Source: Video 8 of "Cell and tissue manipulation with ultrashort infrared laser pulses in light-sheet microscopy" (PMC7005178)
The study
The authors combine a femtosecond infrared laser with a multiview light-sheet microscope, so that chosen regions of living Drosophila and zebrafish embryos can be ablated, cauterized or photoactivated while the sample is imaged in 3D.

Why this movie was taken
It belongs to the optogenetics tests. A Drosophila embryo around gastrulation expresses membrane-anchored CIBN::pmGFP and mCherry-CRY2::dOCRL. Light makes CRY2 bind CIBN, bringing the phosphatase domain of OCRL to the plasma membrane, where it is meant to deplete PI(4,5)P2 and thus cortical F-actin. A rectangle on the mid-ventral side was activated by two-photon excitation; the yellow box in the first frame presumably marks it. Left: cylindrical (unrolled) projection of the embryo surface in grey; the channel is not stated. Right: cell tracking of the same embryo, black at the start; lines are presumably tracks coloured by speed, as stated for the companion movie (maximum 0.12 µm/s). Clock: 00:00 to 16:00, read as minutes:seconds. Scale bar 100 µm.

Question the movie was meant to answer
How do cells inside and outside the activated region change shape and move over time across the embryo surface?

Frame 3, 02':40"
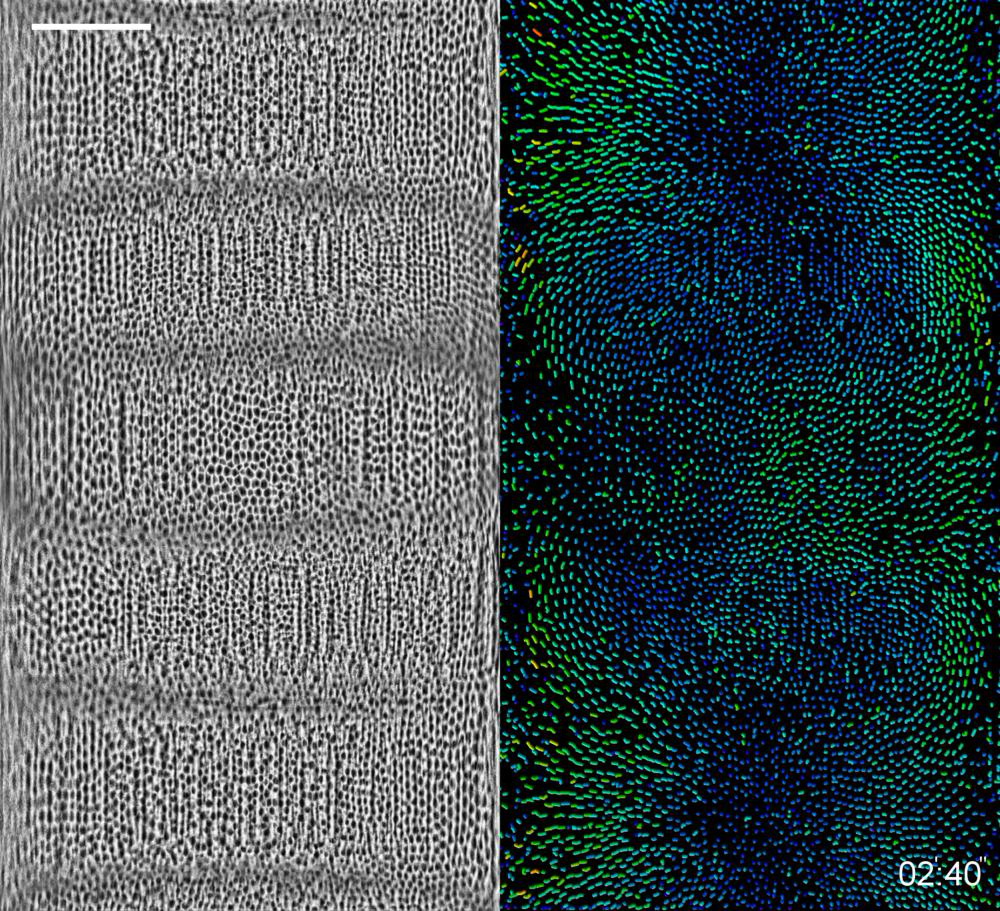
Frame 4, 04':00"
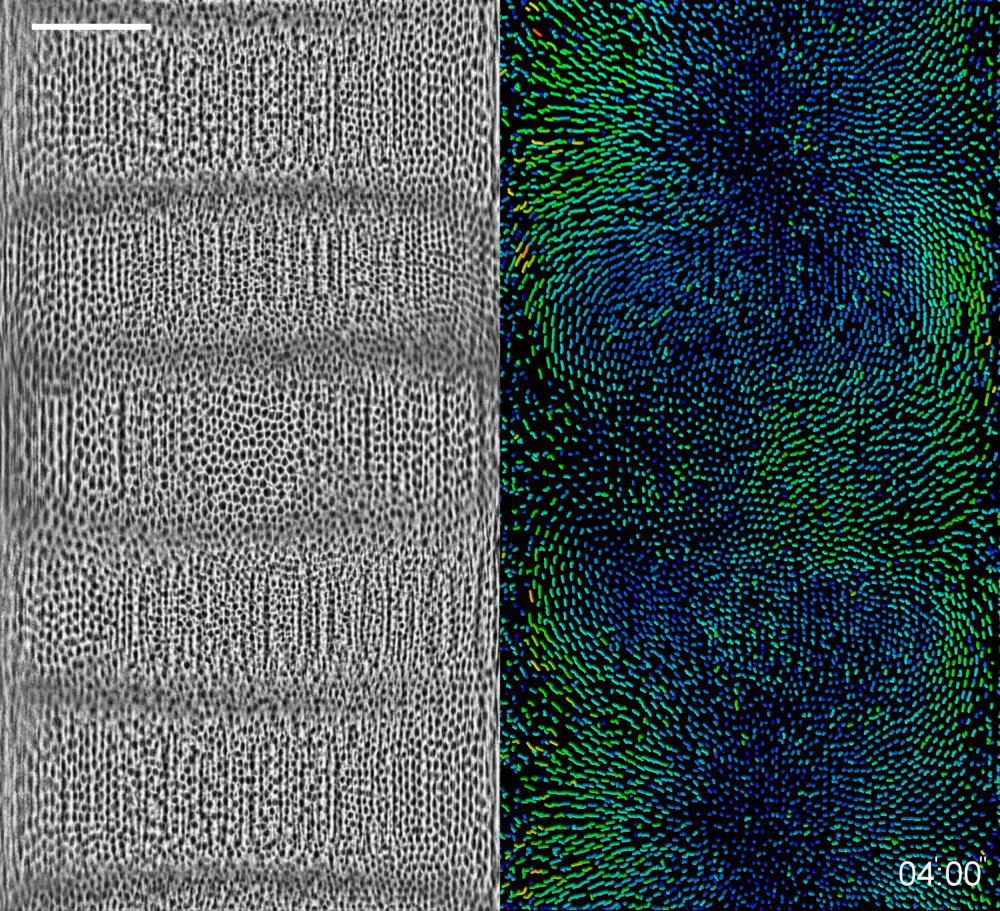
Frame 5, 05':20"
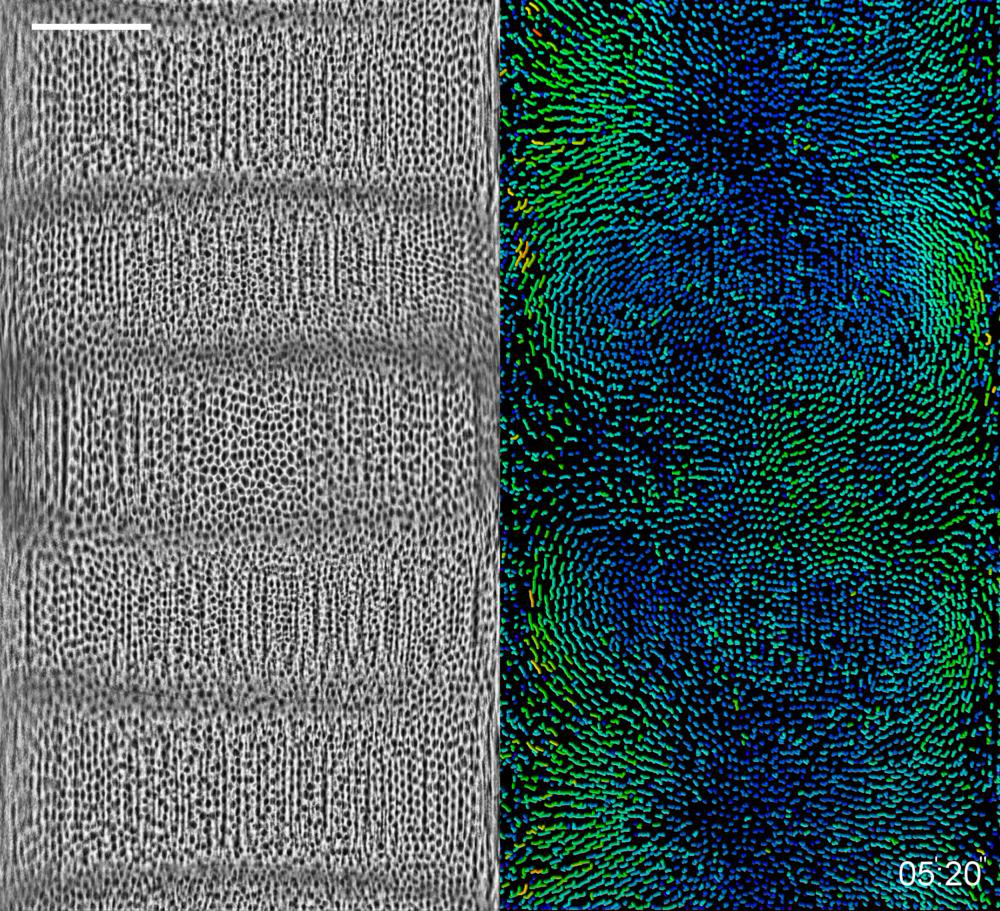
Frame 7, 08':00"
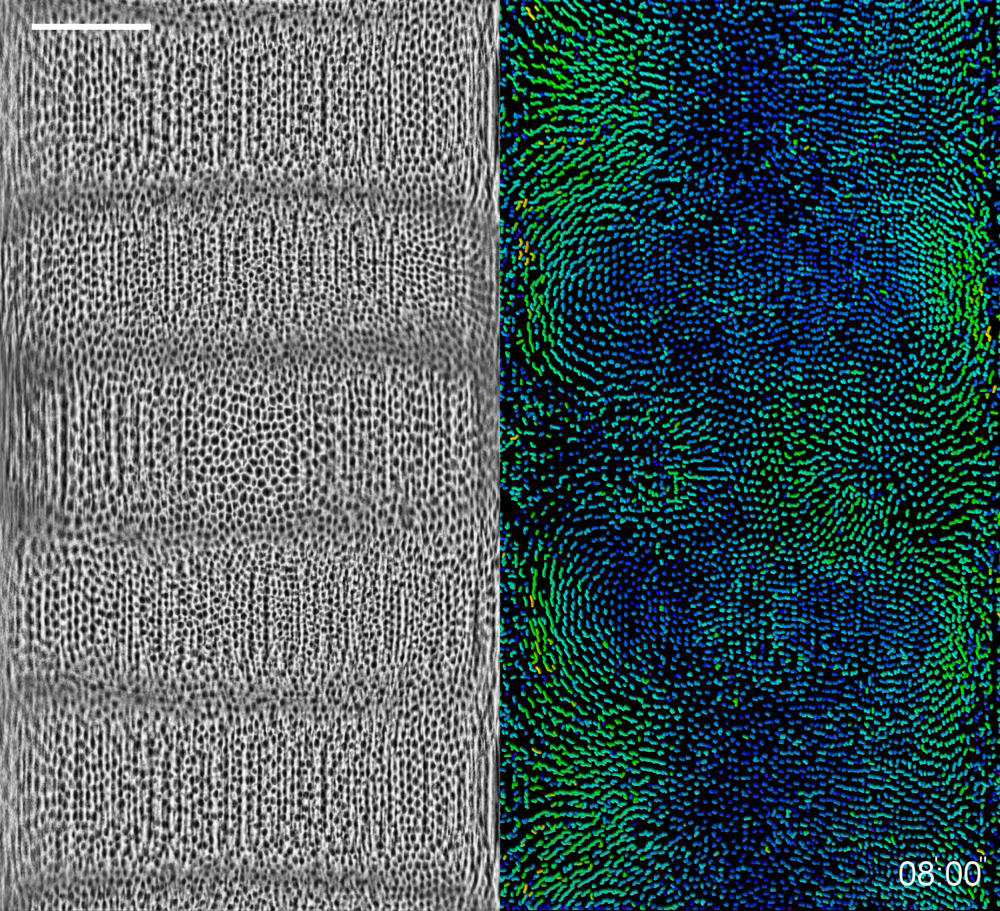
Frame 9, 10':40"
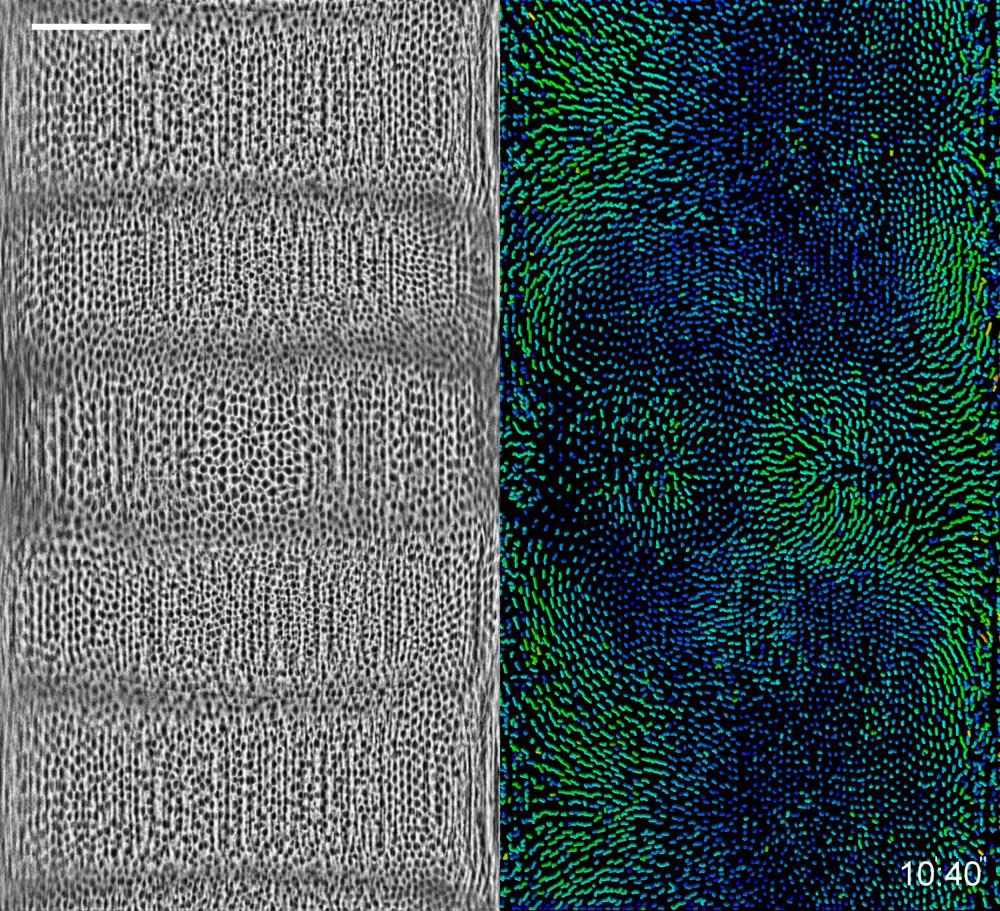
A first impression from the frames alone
Patch apices begin to spread before neighbours gather, then stop widening while neighbours still pull. Seen: patch cells spread a little faster by 04'00", when tissue beyond both ends was itself still spreading. The patch widened further to 10'40", then stopped by 13'20" although convergence on both sides continued. Inference: early widening cannot easily be passive stretch by contracting neighbours, so part may be relaxation of the OCRL-weakened cortex itself, or simply the wider pre-gastrulation ventral expansion. The later plateau suggests a remaining elastic limit, a force balance, or tissue being supplied from the flanks instead.

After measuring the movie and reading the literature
Silenced belly patch keeps lengthening; no plateau by 16:00
In one fly embryo, a light-silenced belly patch grew about 6% in area before its neighbours measurably shrank, as did parts of the untreated belly side, and it then kept lengthening head to tail while narrowing around the girth up to 16 minutes, so the reported stop in widening was not there.

This rests on one embryo, with no tension measurement and no matched unactivated control, so every statement about force is inference.

The finding says that a mid-ventral block of OCRL-silenced cells spreads before its neighbours gather, and later stops widening while they still pull. The first part is confirmed. The second is not, up to the end of the movie.

I linked cells between frames and fitted strain; imposed stretches of 0-5% were recovered in the patch to within 0.1%. Between 00:00 and 04:00 patch area rose 6.1±0.6%, mostly head to tail, with growth in 66 of 81 cells; neighbours stayed within about 1%. Neighbour contraction is clear in the next interval, which contains a registration jump. In movie 7, another view of the experiment, neighbours also grew 3-4% by 04:00, so the contrast is weaker there.

The spread was not special to the patch: 4 of 6 other unactivated windows grew, by 2.5 to 10.4%, while the far-posterior and above-box windows did not. Dorsal tissue shrank 4-7%. This resembles the published pre-furrow flow with a ventral source and dorsal sink, though ours is lopsided. Head-tail stretch alone peaks over the box, and unactivated ventral tissue in movie 9 shows none, so a softer cortex may contribute. Against that, movie 6 shows no patch area gain by 05:17 although recruitment is visible.

From 10:40 to 16:00 the patch lengthened a further 17.6±1.1%, with positive head-tail strain in 56 of 66 cells. Its rate did not fall, and lengthening survives removal of the jump steps (1.345 times). It is uneven: only 31 of 50 head-tail neighbour pairs lengthened in the last two steps. Narrowing around the girth slowed area gain to 1.6±1.3%, which the eye may have read as an end to widening. In movie 7 the patch shortens by 2-3% after 16:00, in all four settings tried, so lengthening does end or reverse, later than claimed. Why is unknown.

The source paper says that activated cells fail to constrict while neighbours do, and plots no strain. A 2015 study with the same tool reported the elongation and attributed it to pulling by neighbours. What is left is a small timing detail in one embryo. Activated and unactivated siblings filmed from before recruitment, with cuts at the patch border before 04:00 and after 16:00, would settle its cause.

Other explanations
(a) Relaxation of the OCRL-weakened cortex as a substantial early contributor, about 20%. For: AP peak over the box; no AP spread in movie 9. Against: equal or larger area gain in some unactivated windows; no patch area gain in movie 6 by 05:17 although recruitment is visible; almost no DV gain. Untested: no tension measurement, and softer tissue under a shared load would look the same.
(b) Neighbours already pulling before 04:00, about 30%, overlapping the main account. For: they fail to share the ventral growth in the main movie. Against: no net shrinkage within about 1% there, and they grow 3-4% in movie 7.
(c) Projection or registration effects explain part of the ventral/dorsal pattern, about 20%. For: lopsided pattern, frame 4-6 jump, cylindrical map. Against: patch spread persists in frames 2-4 and in movie 7; late lengthening persists without the jump steps (1.345).
(d) Elastic limit or force balance by 13:20, about 10%. For: area gain slows, fewer pairs lengthen in frames 11-13, movie 7 reverses after 16:00. Against: regional AP rate does not fall up to 16:00 (8.0, 7.6, 8.4%). A limit after 16:00 is not excluded.

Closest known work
Nearest: PMC4683098 (Guglielmi 2015; opened, passages read): same CRY2-OCRL/CIBN tool and two-photon mid-ventral block (n=5 embryos in its Fig. 5D); activated cells elongate along AP, attributed to pulling by hyperconstricted neighbours. Left as new: only the early timing and the strain map of one embryo.
PMC5843464 (opened): dorsal sink and ventral source well before the furrow in unperturbed embryos; no patch. It covers the early pattern.
PMC8896829 (opened): Rho1 inhibition relaxes cells already constricting; stimulation before onset blocks constriction. Different tool and area.
PMC4846315 (opened): peripheral mesoderm elongates while the centre constricts; no OCRL patch in the passages read.
PMC5440693 (opened): search words hit only a reference; not used.

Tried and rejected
Plateau in AP width by 13:20: rejected regionally; the pair count is weaker (31/50 in frames 11-13). My own earlier wording that lengthening never stops: withdrawn, because movie 7 reverses after 16:00. 'The whole ventral side spreads': narrowed to 4 of 6 windows. Raw cell-density counts disagree in detail and are unusable where cells are lost: patch core is 80.3, 75.4 and 77.8 px2 per cell in frames 1, 2, 4 (no clear early rise from frame 1), and flank values rise although tracked flanks shrink. Smoothed flow boxes kept only for direction. Movie 7 frames 1-7 are one repeated still. Movie 6/7 clock alignment is a guess, not relied on. Not possible here: laser cuts, myosin signal, matched unactivated embryos.

